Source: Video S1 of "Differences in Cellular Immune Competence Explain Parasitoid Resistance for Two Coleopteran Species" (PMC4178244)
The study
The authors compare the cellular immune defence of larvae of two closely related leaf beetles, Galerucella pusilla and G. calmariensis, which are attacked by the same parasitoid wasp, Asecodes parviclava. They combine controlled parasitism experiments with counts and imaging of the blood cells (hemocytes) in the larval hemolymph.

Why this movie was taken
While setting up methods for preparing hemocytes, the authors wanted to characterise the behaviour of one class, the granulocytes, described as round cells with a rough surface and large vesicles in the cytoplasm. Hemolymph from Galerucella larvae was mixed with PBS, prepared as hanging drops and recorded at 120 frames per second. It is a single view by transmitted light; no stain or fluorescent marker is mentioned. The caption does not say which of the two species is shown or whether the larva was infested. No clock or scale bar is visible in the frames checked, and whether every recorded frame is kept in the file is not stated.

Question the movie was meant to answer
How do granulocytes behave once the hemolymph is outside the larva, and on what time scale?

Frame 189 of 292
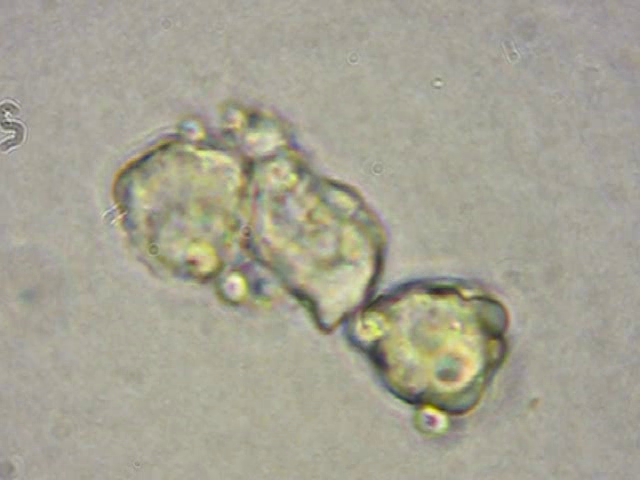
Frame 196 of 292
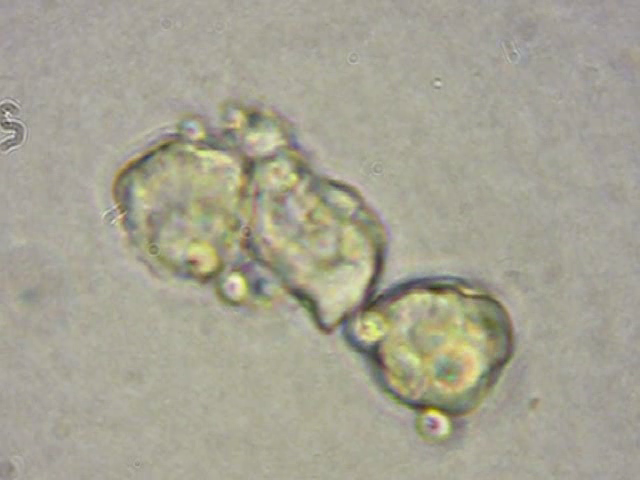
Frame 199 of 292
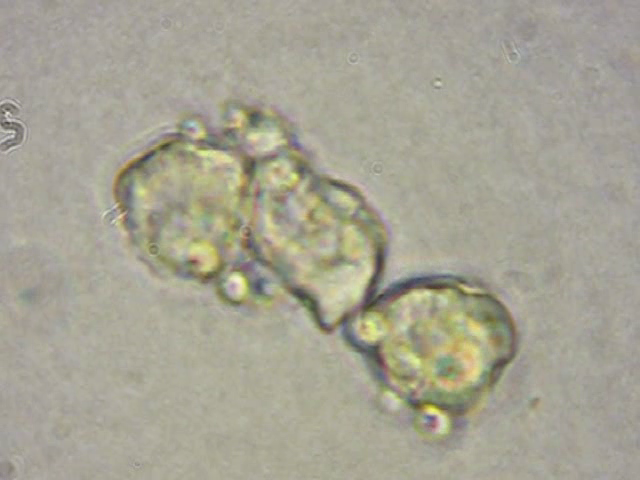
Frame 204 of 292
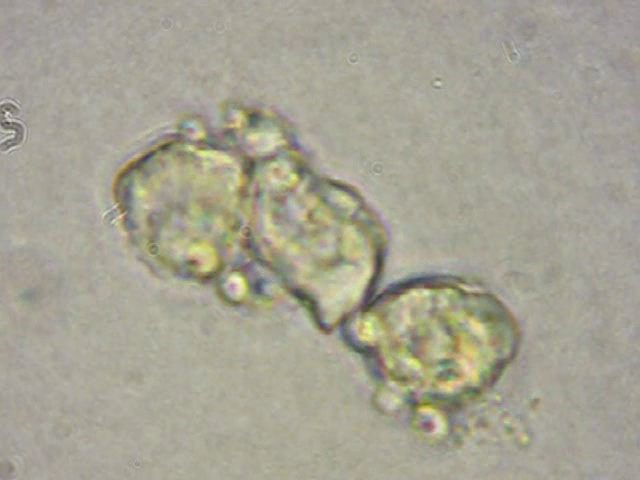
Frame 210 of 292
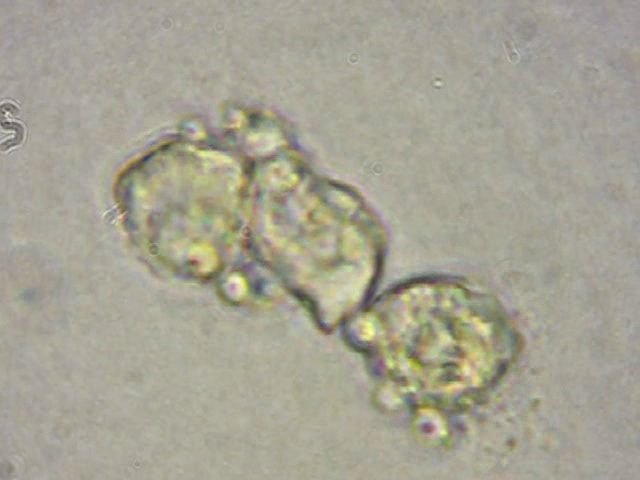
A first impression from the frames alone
A smooth-looking lobe releases discrete grains. Frames: the lobe looks homogeneous just before release (196, 199), discrete specks lie outside it by 200, and many by 204. No matching grains are resolved inside the lobe beforehand. Inference: the stored material may be in solution or densely packed and condense on contact with the drop, as an instant clotting precursor might. The grains could also be membrane fragments, deeper granules expelled through the opening, or particles that were index-matched inside the lobe. Condensation on release would be a different mode of secretion from ejecting preformed granules.

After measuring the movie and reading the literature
Bursting beetle blood cell turns suddenly grainy
In the one beetle blood cell filmed, a smooth-looking edge bursts and sheds tiny grains while most of the cell's inside turns grainy within about a fifth of a second; whether the grains were already stored or formed during the burst cannot be told from this film.

This is one cell and one rupture, and the decisive tests (a membrane dye, phase or interference contrast, grains followed across the edge) do not exist for it. How the grains arise is therefore not shown.

What is seen is firm. A granulocyte loses its lobes, rounds up and bursts. Beside its lower lobe there are no specks above threshold through frame 192, a few weak edge detections to 199, clear grains in 200, 35 in 204 and 44 in 208; a blank window gives 0-2. The lobe is at its smoothest at 196-198.

What that smoothness means is much weaker than it looks. When I pasted the real exterior grains into the lobe at their real density, about two per window, they raised its texture detectably in 52% of trials at full contrast and 9.7% at half. Crowded surroundings would lower contrast further. The lobe could have held such grains unseen.

The interior changes too. Texture rises in 33 of 39 interior tiles, 20 of them by frame 204, against 0 of 84 in the neighbouring cells. But it is not uniform: 6 tiles never rise, the east side is still falling to about 204-206, and the lobe remnant lags to about 209. Only 4 of 39 tiles lead the first outside grain, all beside a bubble that pops out at 197-198, so this lead may be shape change or an earlier breach. Nor was the cell less textured at the start of the film, when it was lobed.

Individual grains do not decide it. The brightest is almost at full contrast when first seen, yet several of 11 short tracks strengthen for a frame or two while others fade. Focus drift could do either.

I prefer stored granules that become visible and partly escape (about 65%). The best support comes from the paper itself: granulocytes are listed as granular, and cells from larvae dissected directly into fixative, before they could rupture, already look coarsely granular. Fixation might precipitate material, so this is not proof. Condensation in the drop (10%) or inside the opened cell (12%) is not excluded.

The source paper reports the rupture, its 50 ms duration and granules around bare nuclei, not the smooth-to-grainy timing. Its nearest analogue that I opened, the Drosophila crystal cell, releases crystals that dissolve. Silkworm and wax-moth granulocytes also release or expose stored granules. What remains new is a timing detail in one cell, of modest interest.

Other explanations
1. Soluble cargo condensing on contact with the drop (first reader's lead). About 10%. For: lobe smoothest just before release; of 11 tracks of 3 or more frames, several strengthen at first (-9.5 to -20.4; -11.6 to -21.6 to -22.5; 7.0 to 13.3 to 15.0). Against: others are flat or weaken (-15.2, -15.4, -10.8; 9.2, 11.1, 8.3), and the brightest grain, followed by eye, peaks at 32, 34, 40, 35, 31. The automatic tracks are short, and some share or swap grains; drift through focus can change contrast either way. One frame (8.3 ms if all frames are kept) could hide fast condensation.
2. Condensation or gelling inside the opened cell as medium enters. About 12%. Fits the 33 of 39 tiles as well as the leading explanation; no test here separates them.
3. Membrane fragments as the main source. About 10%. The lobe margin retreats at 199-200, so some are likely; they do not explain texture in the interior. No membrane marker.
4. Granules expelled from deeper cytoplasm. Counted within the leading explanation; origin of the grains untested.
5. Focus, splice or compression. About 3%. No identical frames; the roughly 30-frame difference peaks do not coincide with 199-200; neighbours 0 of 84. Compression may have erased weak grains.

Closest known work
Nearest: PMC4178244 (opened), the source, same cell: rupture in about 50 ms releasing granulocyte content. Left as new: only the frame-by-frame timing of texture inside and outside this one cell.
PMC7023112 (opened, review): Drosophila crystal cells rupture and release PPO2 crystals, which then dissolve. Same: delivery by rupture. Differs: solids dissolve rather than form.
PMC6646922 (opened): PPO2-GFP crystals before and after loss of membrane integrity; no rupture kinetics in the passages read.
PMC4015701 (opened): Bombyx granulocyte granules store hemocytin, released as insoluble fibres by degranulation, not millisecond rupture.
PMC8643984 (opened): Galleria granulocytes lyse with granules exposed; no time-lapse kinetics.
PMC12295968 (opened): horseshoe-crab granules outside cells after bleeding into saline, then gel clot; degranulation over minutes.
PMC6889498 (opened): cricket granulocytes release nets and die in real-time culture.
PMC11236712 (abstract only): PPO2 crystals dissolve and reassemble inside cells with pH; not secretion.

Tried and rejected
Smooth lobe as proof that grains were absent: rejected, since realistic pasted grains were detected in 52% of trials at full contrast and under 10% at half.
Lower-left lead as proof of formation or unmasking before release: weakened; 4 of 39 tiles, beside the emerging bubble.
Whole-cell change: narrowed to 33 of 39 tiles; 6 never rise, and the east side still falls to about 204-206.
Wave from the breach: half-rise against distance not monotonic (medians 207, 207, 204, 206, 208).
Steady grain growth: mixed over 11 short, partly overlapping tracks.
Grain size and small-spot counts: uninformative.
Swelling: segmented area 15535 (181), 16389 (198), but 16144 at frame 1, and the mask includes halo; osmotic lysis is only a lead.

